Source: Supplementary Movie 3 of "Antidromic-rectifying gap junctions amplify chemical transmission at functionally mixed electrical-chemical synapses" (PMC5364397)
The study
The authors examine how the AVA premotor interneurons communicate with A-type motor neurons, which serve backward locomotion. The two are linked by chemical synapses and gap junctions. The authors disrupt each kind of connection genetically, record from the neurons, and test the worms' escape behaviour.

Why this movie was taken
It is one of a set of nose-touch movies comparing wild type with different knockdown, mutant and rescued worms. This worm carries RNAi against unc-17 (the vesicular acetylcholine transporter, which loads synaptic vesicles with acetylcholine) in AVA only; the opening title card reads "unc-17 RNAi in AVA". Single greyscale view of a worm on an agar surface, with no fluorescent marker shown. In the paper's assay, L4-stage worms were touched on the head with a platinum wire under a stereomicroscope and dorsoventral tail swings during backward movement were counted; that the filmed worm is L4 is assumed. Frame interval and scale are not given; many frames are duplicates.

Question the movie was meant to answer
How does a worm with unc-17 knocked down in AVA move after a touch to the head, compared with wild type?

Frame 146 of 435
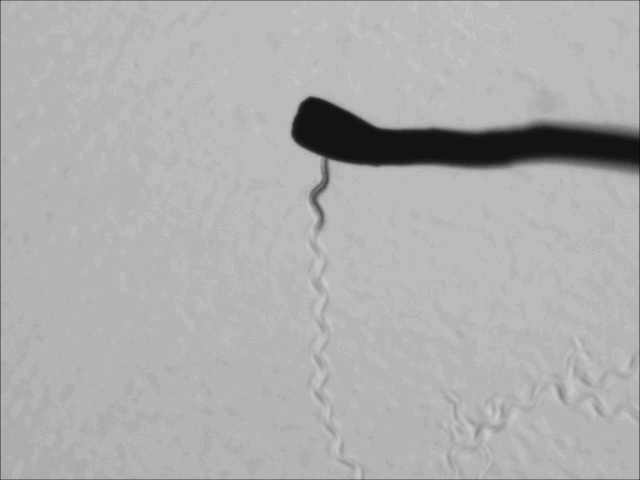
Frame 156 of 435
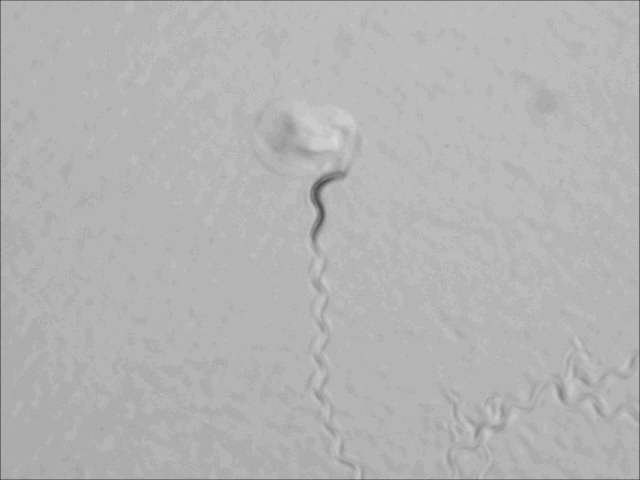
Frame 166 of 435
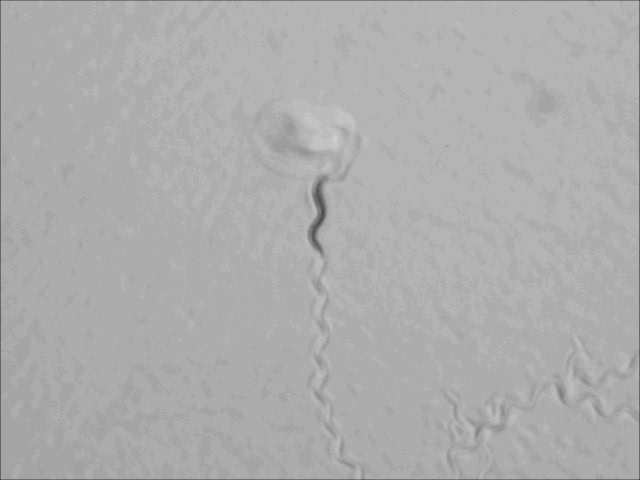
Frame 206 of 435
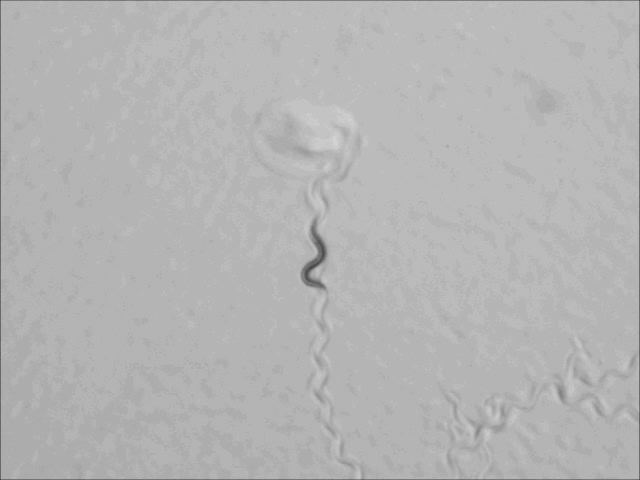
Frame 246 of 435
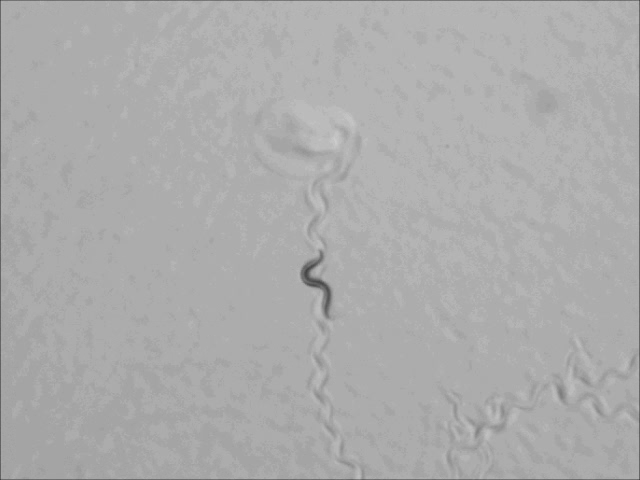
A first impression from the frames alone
Escape begins in good order but ends after about one body length, with no deep turn. Seen: after the touch the worm backs up by about one body length in roughly three tail swings, then crawls forward again along the same track with only shallow head swings. Known from the notes: touch-evoked reversals of four or more body bends most often end in omega turns, and shorter ones in shallow head bends (PMC3614513). The earlier notes also record a longer, faster wild-type escape with an omega turn in the companion movie. Inference: AVA acetylcholine may be needed less to start backward waves than to keep them going long enough to reach the turning stage. Loss of reorientation would then follow from the shortened reversal. This is one worm and one touch, with unknown knockdown extent, and it cannot separate residual acetylcholine, gap junctions, parallel premotor input or the A neurons' own rhythm.

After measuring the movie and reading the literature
Shortened escape without a turn is mostly explained
After a head touch, this one worm with less acetylcholine release from one pair of command neurons backs up slightly less than a body length and then crawls on in its old direction; the paper already counts the shorter retreat, and other papers show that short retreats usually end without a deep turn.

The deciding tests are missing. Only one AVA unc-17 knockdown worm was filmed, for one touch, with no control RNAi and no turn scoring at matched reversal length. The cause of the missing turn is therefore untested.

What is seen agrees with the first reader. After contact the worm backs 0.89 of a body length in about three to four tail swings, slows, and crawls forward again within 6-9 degrees of its line of retreat. Bends run regularly from tail to head, and no coil forms. The reversal spans ten distinct images, so real speeds are unknown.

Five companion movies, one worm each, were measured the same way. Closed omega turns appear in 2 of 2 long reversals (wild type 1.41 body lengths, rescue 1.67) and 0 of 4 short ones, counting this worm. Short reversal and missing omega go together in these six animals.

The claim that lost reorientation follows from a short reversal fared worse. The other three short-reversal worms all changed direction, by about 47-54, 77-88 and 28-32 degrees; the second had backed almost as far as this one, 0.86 body lengths. Nor is "started normally, stopped early" shown: peak backing speed was 0.152 body lengths per step, against 0.187 in wild type and 0.191 in rescue, if frame intervals are equal.

The paper already covers the main effect. Its Fig 8a shows about 3.1 tail swings against 5.6 in wild type, 100 per group. Fig 3 shows that AVA-dependent currents in this strain are weakened but survive, and Supplementary Fig 7 shows normal electrical coupling. So residual acetylcholine is a real candidate for the remaining swings. The Discussion already suggests that amplified transmission prolongs escape. Turns, heading and distance were not found in the parts I read.

The nearest paper, PMC7338056, shows the turn rate rising during a reversal, and 272 of 594 control reversals ending without a turn. PMC3614513 links short reversals to shallow head bends. PMC5780044 proposes that A-motor neurons make the backward rhythm and AVA chemical synapses sustain it.

My verdict is an ordinary combination: a weakened AVA synapse shortens the reversal, and short reversals usually lack omegas, with plain trial variation as the main rival for this worm. What remains new is one anecdote. A separate role for AVA acetylcholine in turning is possible but unlikely, and would need many knockdown, control and rescued worms compared at matched reversal length.

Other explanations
1. Ordinary trial variation, about 35% for the missing turn. For: in control (mechanosensory ChR2) worms 272 of 594 reversals ended without a turn (PMC7338056). Against: nothing in one trial; it does not explain the population drop in swings.
2. AVA acetylcholine promotes turning independently of reversal length, about 4%. For: only this worm kept its heading (6-9 deg against 28-88 deg in 3 of 3 other short-reversal worms). Against: one worm per genotype, and omegas are missing in those three as well.
3. Different touch. For: wire shape, contact and agar dents differ between movies. Against, for the strain only: scorer blind to genotype, n=100. Not excluded for this trial.
4. Artefact of repeated frames or tracking, under 3% for the retreat itself: it is plain by eye.
5. Remaining backing carried by residual acetylcholine (supported by the surviving currents), gap junctions, AVD/AVE or the A neurons' own rhythm: not separable here.

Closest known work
Nearest: PMC7338056 (Wang 2020, opened at passages). Same: escapes end either forward or in an omega, and the turn rate grows during the reversal; inhibiting AIB quickly ends backing. Differs: no AVA acetylcholine knockdown in the passages read.
PMC5364397 (source, opened): same strain, shortened reversal as tail swings, n=100; turns not scored.
PMC3614513 (Donnelly 2013, opened at passages): omega likelihood rises with reversal length; tdc-1 or RIM-ablated worms make short reversals and fewer omegas. Different cause.
PMC5780044 (Gao 2018, opened at passages): A-motor neurons oscillate alone; AVA chemical synapses permit sustained reversals. Nearly the reader's mechanism, from other mutants and ablations.
PMC6062986, PMC8932558: abstracts only.
Left as new: only that one AVA unc-17 RNAi worm made a short reversal with no turn, an anecdote.

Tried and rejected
Repeated frames as the cause: rejected, all nose-touch movies opened have the same 10-frame hold. Loss of reorientation as a general result of short reversal: 0 of 3 other short-reversal worms kept heading. A clean 'normal start, early stop': not established, peak speed was lower too. My first heading value for the unc-7 worm, 92 deg, used only two pre-touch frames; measured from its line of retreat it is 47-54 deg, and I use that. The 0.60 end-to-end value at frame 366 is a tracing error. Swing counts in the unc-7 and ok2949 movies were not trusted because of early segmentation failures and tail noise. Two searches for AVA cholinergic knockdown and turning returned no paper scoring turns after AVA unc-17 knockdown, among open titles and abstracts only.

